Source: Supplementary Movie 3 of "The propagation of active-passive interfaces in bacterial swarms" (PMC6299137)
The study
The authors grow swarming colonies of the rod-shaped bacterium Serratia marcescens (strain ATCC 274) on soft agar, use high-intensity light from an unfiltered mercury lamp (including UV) to make a compact patch of cells passive (non-motile), and study the boundary between passive and active cells.

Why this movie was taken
It gives a zoomed-out view of one passive domain made near the expanding edge of a colony. Single panel, 20x objective (NA 0.45), no fluorescent marker: the grey image is the bacterial layer. Overlaid arrows are local velocities from particle image velocimetry (PIV), coloured by speed from blue (0 µm/s) to red (50 µm/s). In the paper, a pale curve marks the colony edge (precursor fluid film). Scale bar 40 µm. Played at 0.4x real speed; no clock is printed. The frame interval, the aperture shape and whether the lamp is on or off during the clip are not stated for this movie.

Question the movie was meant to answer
How do the bacteria move in and around the passive domain, and how does the motion vary across the field, including towards the colony edge?

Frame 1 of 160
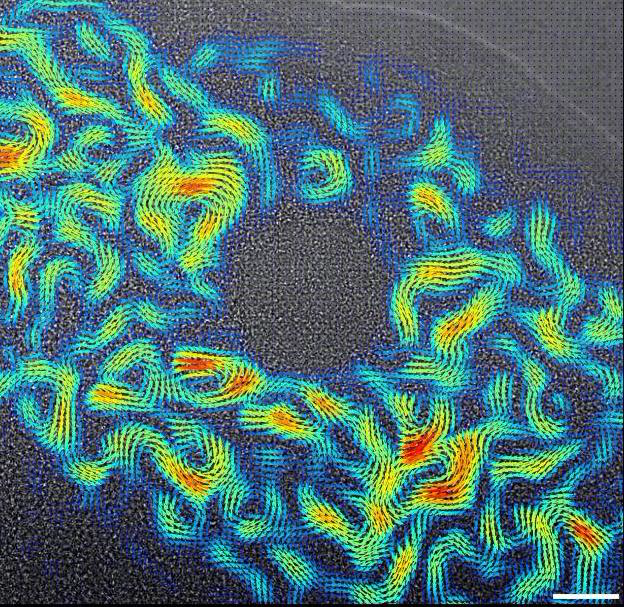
This is a Serratia marcescens swarm, a dense film of flagellated rods moving over soft agar in fluid they draw from the gel. Each cell pushes itself with rotating flagella. In dense bacterial suspensions, steric contacts and flow coupling between neighbours are known to align the rods into short-lived jets and whirls far larger than one cell. Intense light can damage cells and disable their motility, so the authors use it to make a passive patch and ask how the active swarm behaves against it.

The patch is already established: a roughly round domain about 100 µm across has essentially no measurable flow although bacteria still fill it, so it is a packed, immobile mass rather than a gap. Around it the swarm is turbulent, with curved streams and vortices tens of micrometres across, the fastest near 50 µm/s. Speed falls steeply at the domain's margin, where some streams run along it, as if deflected by a soft wall.

Motion also weakens toward the colony edge, with almost none next to the precursor film; cells there are probably sparser or more confined, though faint texture could make PIV under-read them. A second quiet area lies on the side away from the edge, perhaps the slower colony interior. One frame cannot show whether the passive domain is stable.

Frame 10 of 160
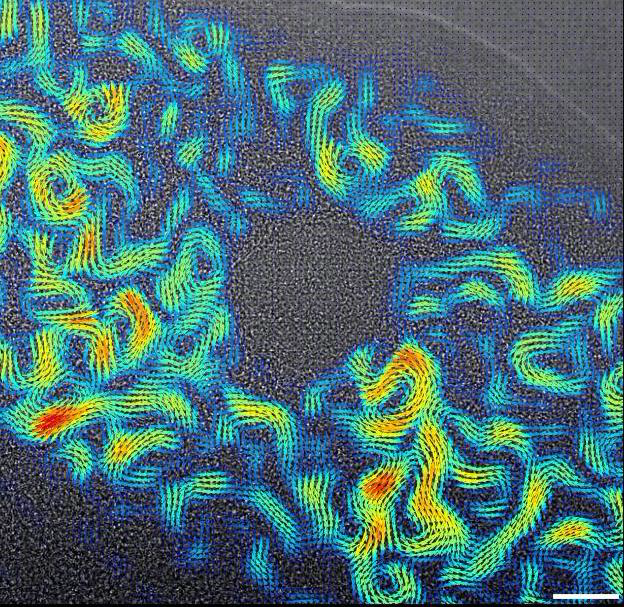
The active swarm keeps reorganising while the passive domain holds still. On the interior side of the domain, rods moved together in a jet that strengthened to the top of the speed scale, lasted several frames, then weakened and broke up. Nearby streams bent into a hooked swirl against the domain's margin. This fits known behaviour of dense pusher-type swimmers, whose aligned streams tend to bend and buckle, so a jet probably feeds the next whirl; the frames don't trace individual cells through that handover.

Flow also faded beside the domain in one sector and picked up on its edge-facing side, so the local pattern along the margin is transient. The passive rods kept their individual places, with the fine texture of the mass unchanged and no stream crossing it, so this is a jammed, immobile layer that resists these short-lived stresses. The quiet interior zone is different. It stays quiet in the flow map, yet its texture is largely replaced within about five frames, so cells there probably still move, but without forming coherent streams. The lack of flow near the colony edge also persists.

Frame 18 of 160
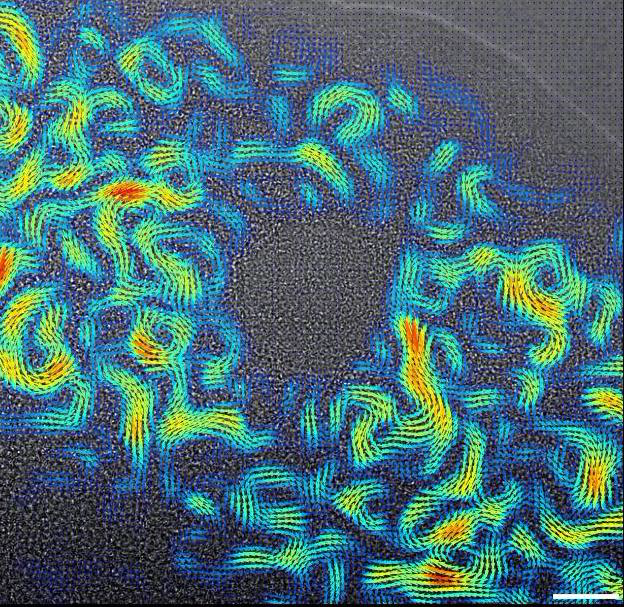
The swirl pressed against the passive domain has turned into a jet. Over the first few frames the rods' hooked stream closed into a whirl, and its flank next to the domain straightened and fused with the stream leading away from the margin. That jet reached the top of the speed scale about halfway through, then weakened as the whirl opened into a loose S-shaped bend. Here a whirl fed a jet, so the handover I suggested earlier can also run the other way, as expected if alignment and buckling continually compete.

The jet ran beside the domain rather than into it, probably because packed, immobile cells block head-on motion and leave rods free to slide along them. Its fastest part lay about 30 µm out, which argues against a very wide zone of inhibited neighbours. Cells nearer in were slower: flow averaged about 5–9 µm/s within 10 µm of the margin, against about 15 µm/s beyond 20 µm. Drag from the immobile mass or partial impairment could explain this, and PIV averaging blurs the step. The domain neither moved nor visibly eroded.

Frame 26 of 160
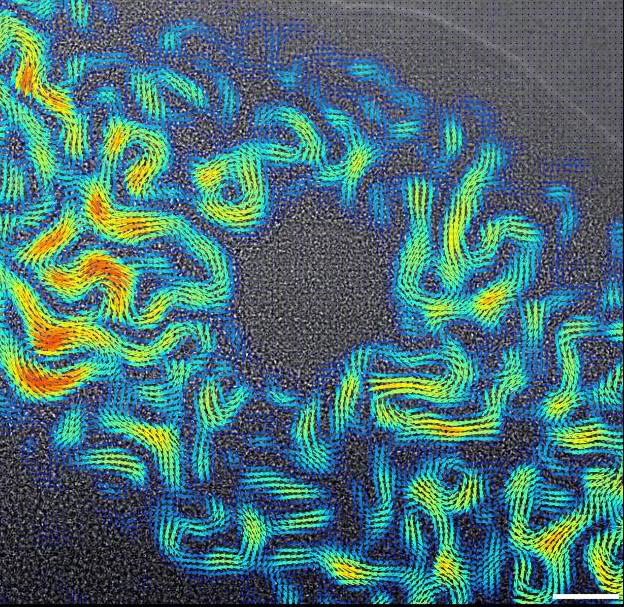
The jet beside the passive domain has lost its alignment, and the rods have regrouped into streams running across its old path. The jet shortened and broke into pieces within about three frames. A band roughly perpendicular to it then formed and strengthened, and by the end it was part of a folded, S-shaped stream. This fits the bending instability known in pusher-type swimmers: aligned rods amplify small bends until the stream folds. The new band could also have been recruited from neighbouring cells, since PIV doesn't follow individuals.

On the domain's opposite flank, cells gathered into several fast, winding streams. One now reaches the margin, bends along it and turns back, while a whirl has formed on the adjoining, edge-facing stretch. Both support deflection by a packed barrier, and fast flow has shifted from one flank to the other without any stream entering. The domain's outline holds, so these stresses still don't visibly mobilise the passive cells.

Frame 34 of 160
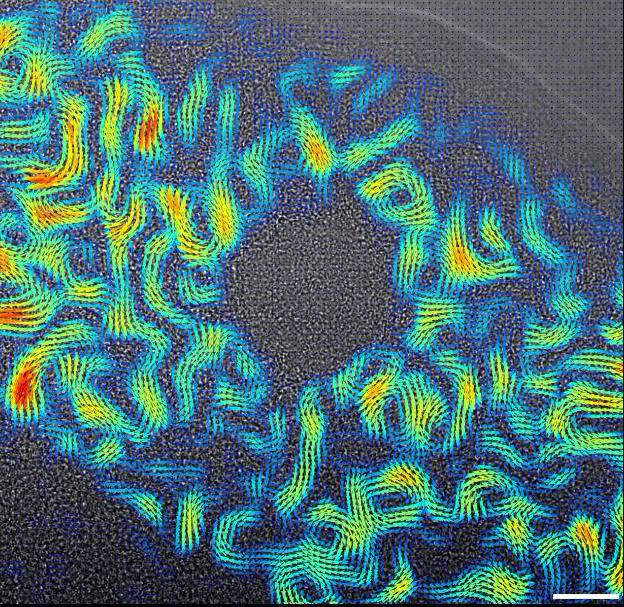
The folded stream on one flank of the passive domain has broken up, and the rods there have regrouped at right angles to it. Its two long bands lost alignment within about three frames. Where they had bent nearest the domain, cells sped up into a compact burst that fed one flank of a small whirl against the margin, and this lasted several frames before weakening. The old bands gave way to a row of short streams crossing their former path, still roughly 25 µm apart. That repeated spacing suggests a preferred vortex size set by the cells' own interactions, as known for dense bacterial turbulence, more than by the domain's 100 µm width.

On the opposite flank, the stream that had turned back at the margin dissolved, and a new whirl closed on another edge-facing stretch. Whirls therefore form and vanish at several margin sites, probably because cells deflected by the barrier curl there, though similar whirls also arise away from it. The passive mass stays unmoved.

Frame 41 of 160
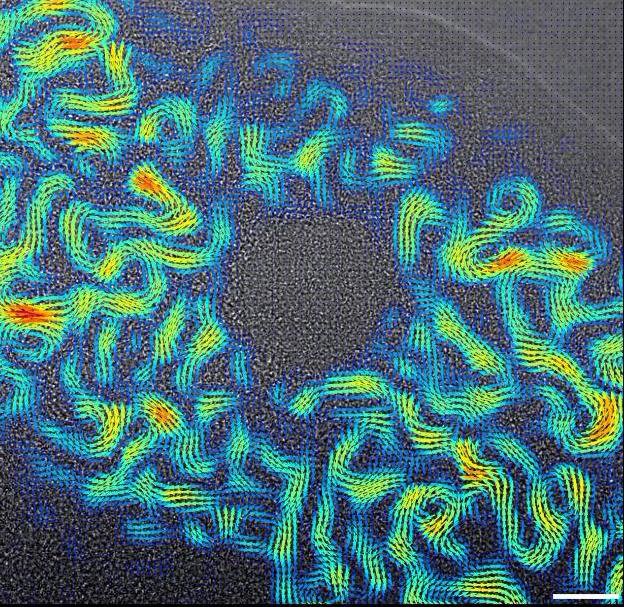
The active cells beside the domain have linked their short, separate streams into one winding current. Within about two frames, neighbouring streams of the crossing row joined through tight U-turns into an S-shaped stream, which sped up towards the top of the scale. The S then relaxed: its inner arm flattened along the passive margin, while a burst farther out strengthened as the S slowed. A chain of streams now leads away from the margin. Side-by-side streams were probably flanks of counter-rotating whirls, so local realignment could merge them. Whether motion passed outward or the burst grew independently is unclear.

On the edge-facing margin, the whirl opened and left a short stream running along the barrier, again consistent with blocked cells sliding sideways. A jet well away from the domain stayed fast throughout, so stream lifetimes vary widely. The passive mass still shows no flow or clear erosion, and motion toward the colony edge remains weak.

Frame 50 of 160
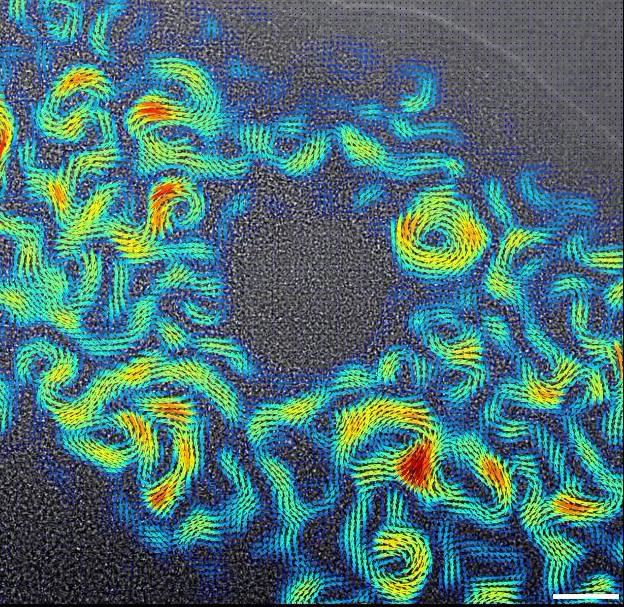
The swarm has closed a large, well-ordered whirl against the passive domain. The rods' short stream running along the edge-facing margin joined a neighbouring stream through tight turns, and within about four frames the loop rounded into a vortex roughly 55 µm across. It kept its place and sped up to the end. Walls that fully enclose a bacterial suspension are known to hold a steady vortex (PMC11929451). The packed margin borders this one on only one side, but may still help hold it. A smaller whirl closed well away from the domain, however, so a barrier isn't required. These sizes weaken my earlier inference of one preferred vortex size from the 25 µm spacing.

On the interior-facing side, cells built a folded jet whose fast parts lay about 40 to 80 µm out from the margin. It reached the top of the scale and persisted, probably because adjoining swirls reinforced it. Short streams toward the colony edge linked into a wavy current skirting the domain. The passive mass shows no flow or visible erosion beside the whirl.

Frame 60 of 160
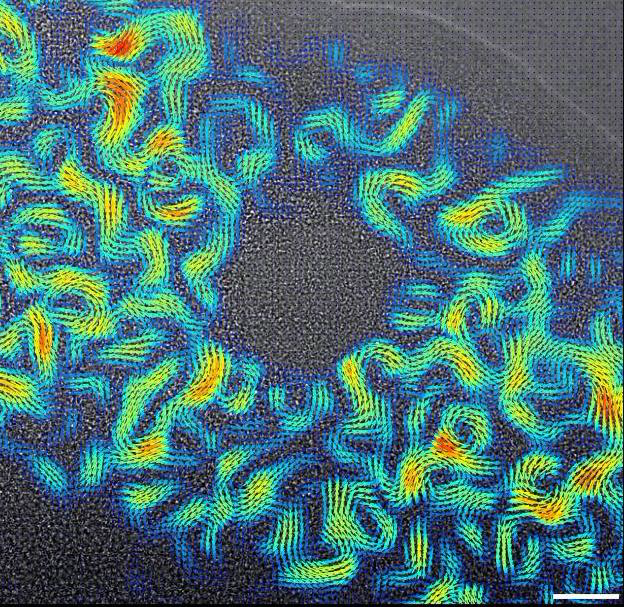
The swarm's ordered whirls are short-lived, and the passive margin did not stabilise the large one. That vortex stretched and slowed within two or three frames, then opened into streams beside the domain. By seven frames an eye-shaped whirl had closed roughly 30 µm farther out, either re-formed from the same rods or newly assembled by their neighbours. This weakens my earlier suggestion that the margin helps hold a vortex.

On the interior side, the fast jet curled round and joined a neighbouring stream into an elongated whirl well away from the margin. It lasted about five frames while slowing, then broke up, leaving a smaller, rounder whirl nearby. This supports a jet feeding a whirl, probably as small bends in the aligned stream grow.

On another flank, rods linked into a long stream following the passive outline, consistent with sliding along packed cells. The wavy current toward the colony edge broke into short hooks. The passive mass remains still and its outline intact.

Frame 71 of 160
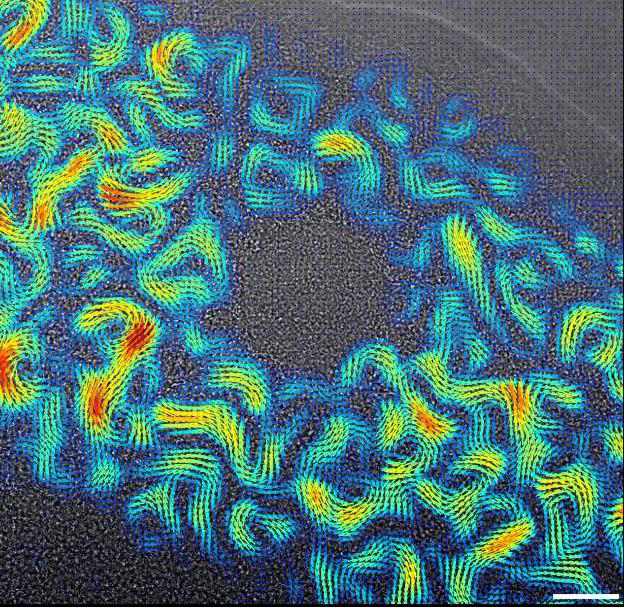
The active cells on one flank, well out from the passive domain, have gone through another cycle of alignment and folding. Two tight whirls opened within two to four frames, and the rods stretched into long lanes. Two of these joined at a U-turn into a hairpin about 60 µm long with arms about 25 µm apart, probably carrying opposing flow. It held for about three frames; then one arm failed, a small whirl closed briefly beyond its former position, and streams ran across the old path. This fits alignment repeatedly undone by bending, here well clear of the margin, so the barrier isn't needed to drive it.

At the margin, the long stream following the passive outline broke away and a slow, angular loop later closed there. Toward the colony edge, the eye-shaped whirl opened, and weaker whirls of about 40 µm formed elsewhere. Those cells evidently still coordinate despite slower swimming, so low speed doesn't mean lost collective motion. The passive mass stays still, with no visible erosion.

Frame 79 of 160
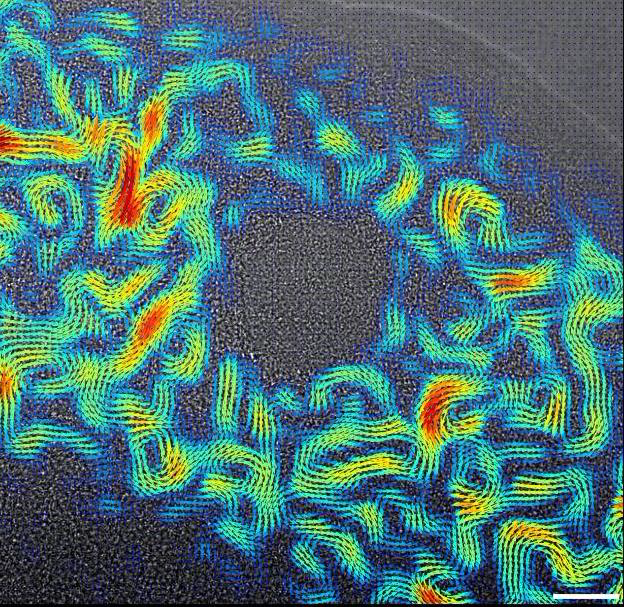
The rods on one flank of the passive domain have folded two separate streams into a hairpin, and this time the fold itself became the fast jet. Within about three frames the streams turned into side-by-side bands roughly 25 µm apart, joined by a U-turn and so probably carrying opposing flow. Both sped up for two or three frames, then the fastest swimming shifted into the bend, leaving a single arc near 50 µm/s. Bending therefore need not dissipate a stream; cells realigning around the turn probably pool their thrust, although PIV cannot show whether the same cells stay in it. Small whirls closed beside the arc as neighbouring rods curled.

On the opposite flank, the slow angular loop at the margin opened and cells joined a stream running along the passive outline. Toward the colony edge, the weak whirls broke into short patches, so coordination there is also brief. The passive mass still shows no flow or erosion.

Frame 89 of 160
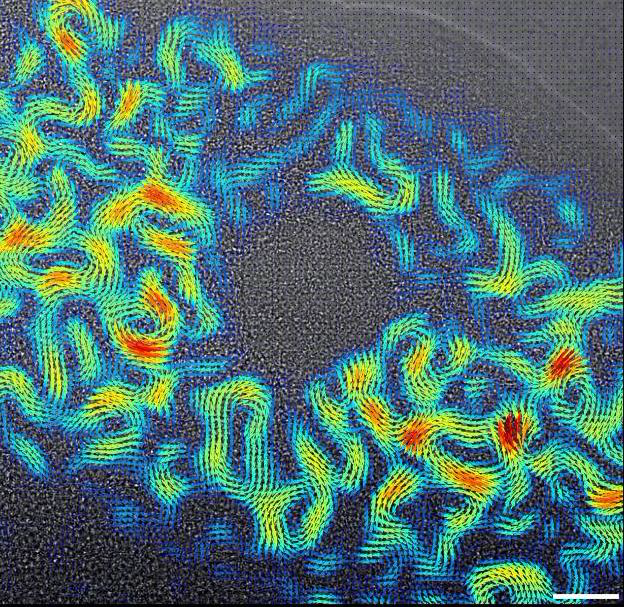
The fast arc became part of a longer folded current. Within two frames the rods in it slowed and stretched into a narrow hairpin; one arm then sped up and curved. A neighbouring lane strengthened, shortened and joined it, leaving an eye-shaped loop about 65 µm long. The fastest swimming, near 50 µm/s, is now concentrated where streams meet. Local alignment probably lets adjoining groups combine their thrust, though short bursts with fanned vectors are less secure PIV readings.

On the opposite flank, a jet strengthened for about three frames, folded into a hairpin and weakened, while a separate ring closed nearby. Again cells align, speed up, then bend.

At the edge-facing margin, a small hooked whirl lasted about six frames before loosening. On the interior-facing margin, cells formed a roughly 60 µm hairpin with its bend against the domain, consistent with rods turning back at a packed barrier. The passive mass itself shows no flow or visible erosion.

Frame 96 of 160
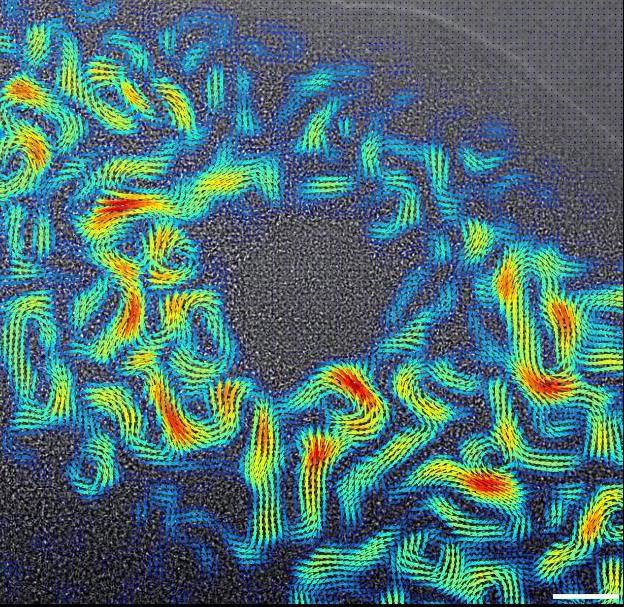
The loop of rods on the outer flank has come apart, but one of its sides outlived it. The upper side split into separate streams within about four frames, while the lower side became a jet that reached nearly 50 µm/s and stayed fast to the end. A whirl therefore need not fail as a unit; well-aligned cells probably keep adding thrust after their partners turn away.

Farther out, cells formed a hook that lengthened into a hairpin, with its bend fast for several frames. This second fast bend supports the idea that turning need not cost speed.

Beside the domain, a stream accelerated to the top of the scale and curled into a hook within roughly 10 µm of the margin, further evidence that motility loss is local. The interior-facing hairpin gave way to a lane leading away from the domain, and across the domain a jet joined a current skirting its edge-facing side. The passive mass remains still, and flow toward the colony edge stays weak.

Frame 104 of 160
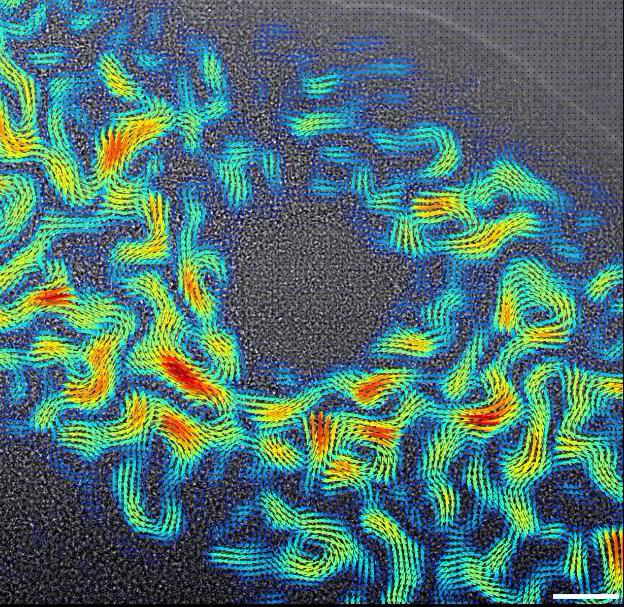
The rods on the interior side of the passive domain have joined into long lanes and lost them again. A small whirl closed in the stream next to the hooked jet. Within about two frames its outer flank sped up and linked with that jet into a lane roughly 100 µm long, with a second lane about 25 µm closer to the domain. By the end both had buckled into short bursts, as expected if alignment is unstable to bending.

Farther out, the hairpin's fast bend opened into a junction. One part then closed into a whirl of about 45 µm, while the other became a separate stream.

The lane leading away from the domain also disappeared, and a jet there now feeds a stream skirting the margin, consistent with sliding along packed cells. Between the domain and colony edge, cells built a loop approaching 40 µm/s, so my "weak" flow toward the edge is an average tendency, with a limit that varies locally. The passive mass stays still.

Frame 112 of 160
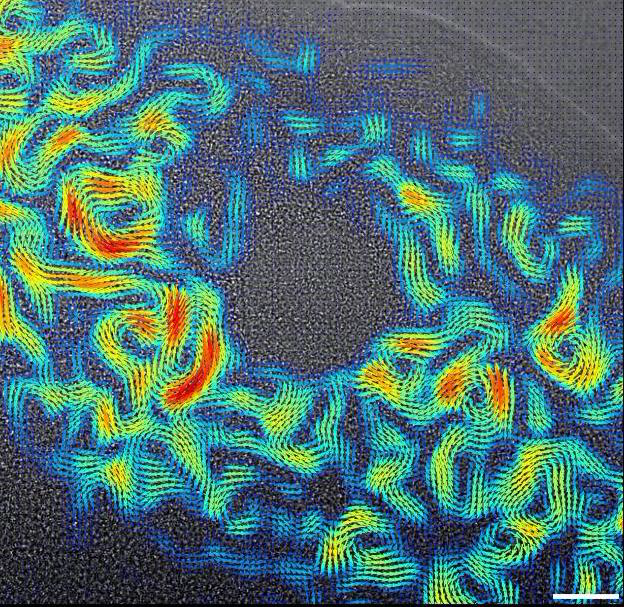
The rods beside the interior-facing margin have folded two streams into a U about 20 µm wide, one arm of which follows the passive outline. Instead of slowing, the fold strengthened and stayed near the top of the speed scale for about four frames. Its peak speeds fell steadily toward the barrier, from over 40 µm/s beyond 20 µm to about 34 µm/s at 10–15 µm and 25–30 µm/s closer in. Cells about 20 µm from the passive mass are therefore fully motile, while those next to it are slower, as expected if the immobile layer drags on them or some are impaired.

Farther from the domain, a stream changed partners. It was first the fast flank of one whirl; as that opened, cells on its other side curled round to close a new whirl about 55 µm across. A shared flank implies that the two whirls turned in opposite senses, so a jet may link successive vortices.

On the opposite flank, a winding chain of streams broke up as a roughly 30 µm whirl formed and persisted. The loop nearer the colony edge split into short streams, some following the domain's outline. The passive mass shows no flow or visible erosion.

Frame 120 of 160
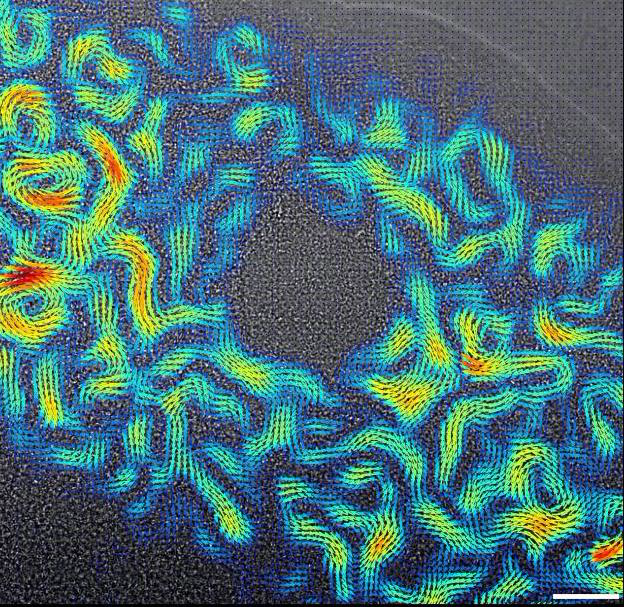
The rods at the passive margin closed a whirl that stayed pressed against the barrier for about five frames before opening. Bursts beside the domain curved together within one to three frames into a loop about 30 µm across. Its outer flank sped up as the loop linked with a stream skirting the domain's edge-facing side, so cells sliding along the packed mass may feed or drain such a whirl. By the end the loop had become a wedge of streams, so linking into a longer current did not prolong its life.

The persistent whirl farther out opened early, and a hairpin about 60 µm long later formed nearby. Another folded stream, well away from the margin, closed into a vortex of similar lifetime, again showing that no barrier is needed.

On the interior-facing margin, the fast U slowed and came apart; a winding lane now bends toward the domain there. The passive mass shows no flow or clear erosion.

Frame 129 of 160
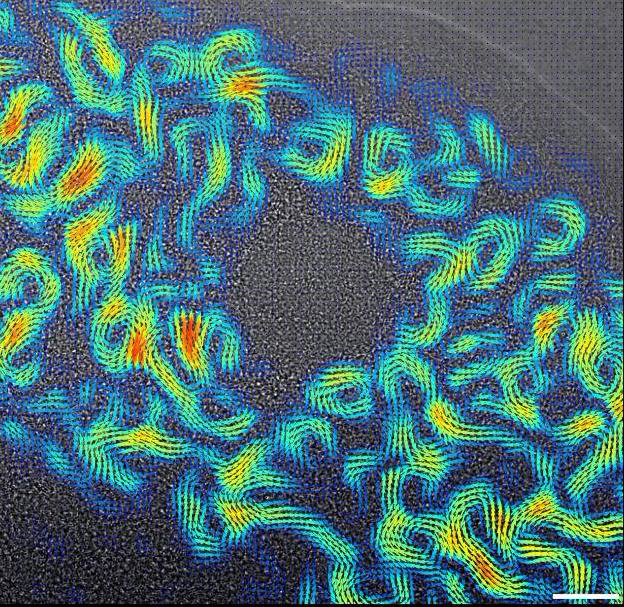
The rods between the passive domain and the colony edge have curled into a row of whirls, most about 30–40 µm across. A long folded stream there condensed into an eye-shaped whirl within about five frames and stayed closed, while smaller streams curled up nearby. Their modest speed shows again that slower cells still coordinate. The limited space may favour small whirls, but similar ones also form elsewhere.

On the interior side, the lane bending toward the domain lost its margin-directed arm as the remaining stretch straightened into a jet. It stayed near the top of the scale for several frames, probably because aligned cells pool their thrust. A parallel lane strengthened about 30 µm closer to the domain, and the jet ended as one flank of a small whirl.

Along another margin, a stream following the passive outline broke up, and a whirl closed against the barrier. Farther out, the hairpin separated into arms and whirls formed briefly nearby. The passive mass shows no flow or clear erosion.

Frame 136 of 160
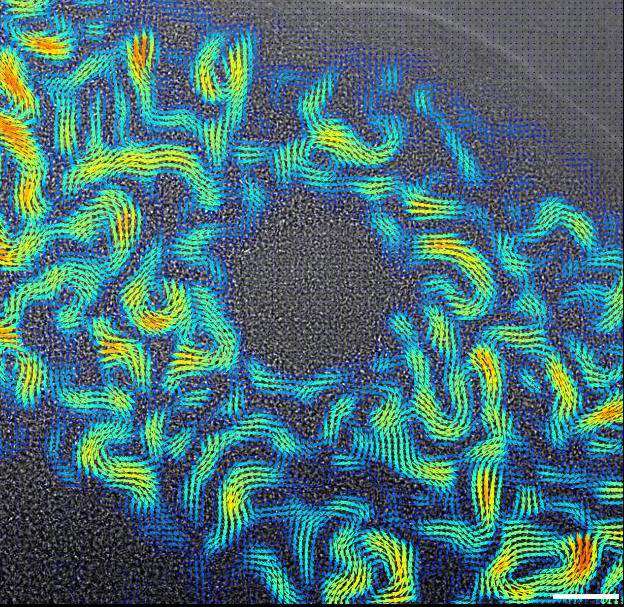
The whirls at the passive margin were dismantled and their rods joined streams. On the interior side, the jet beside the domain curled into a whirl about 35–40 µm across by two frames in; it stayed closed for roughly three more, then opened into a bent stream along the barrier. At another stretch, the margin whirl flattened into a stream skirting the passive mass, again consistent with blocked cells sliding sideways.

Farther out, a small whirl closed briefly between two streams. As it opened, its outer flank linked with an existing burst into a lane about 100 µm long, so neighbouring groups probably align end to end. Beyond that, a folded jet closed into an elongated loop, with the fastest swimming shifting round its perimeter, perhaps carried by the circulating cells.

Toward the colony edge, the eye-shaped whirl opened and nearby streams formed a hook; that row was transient. The passive mass shows no flow or clear erosion.

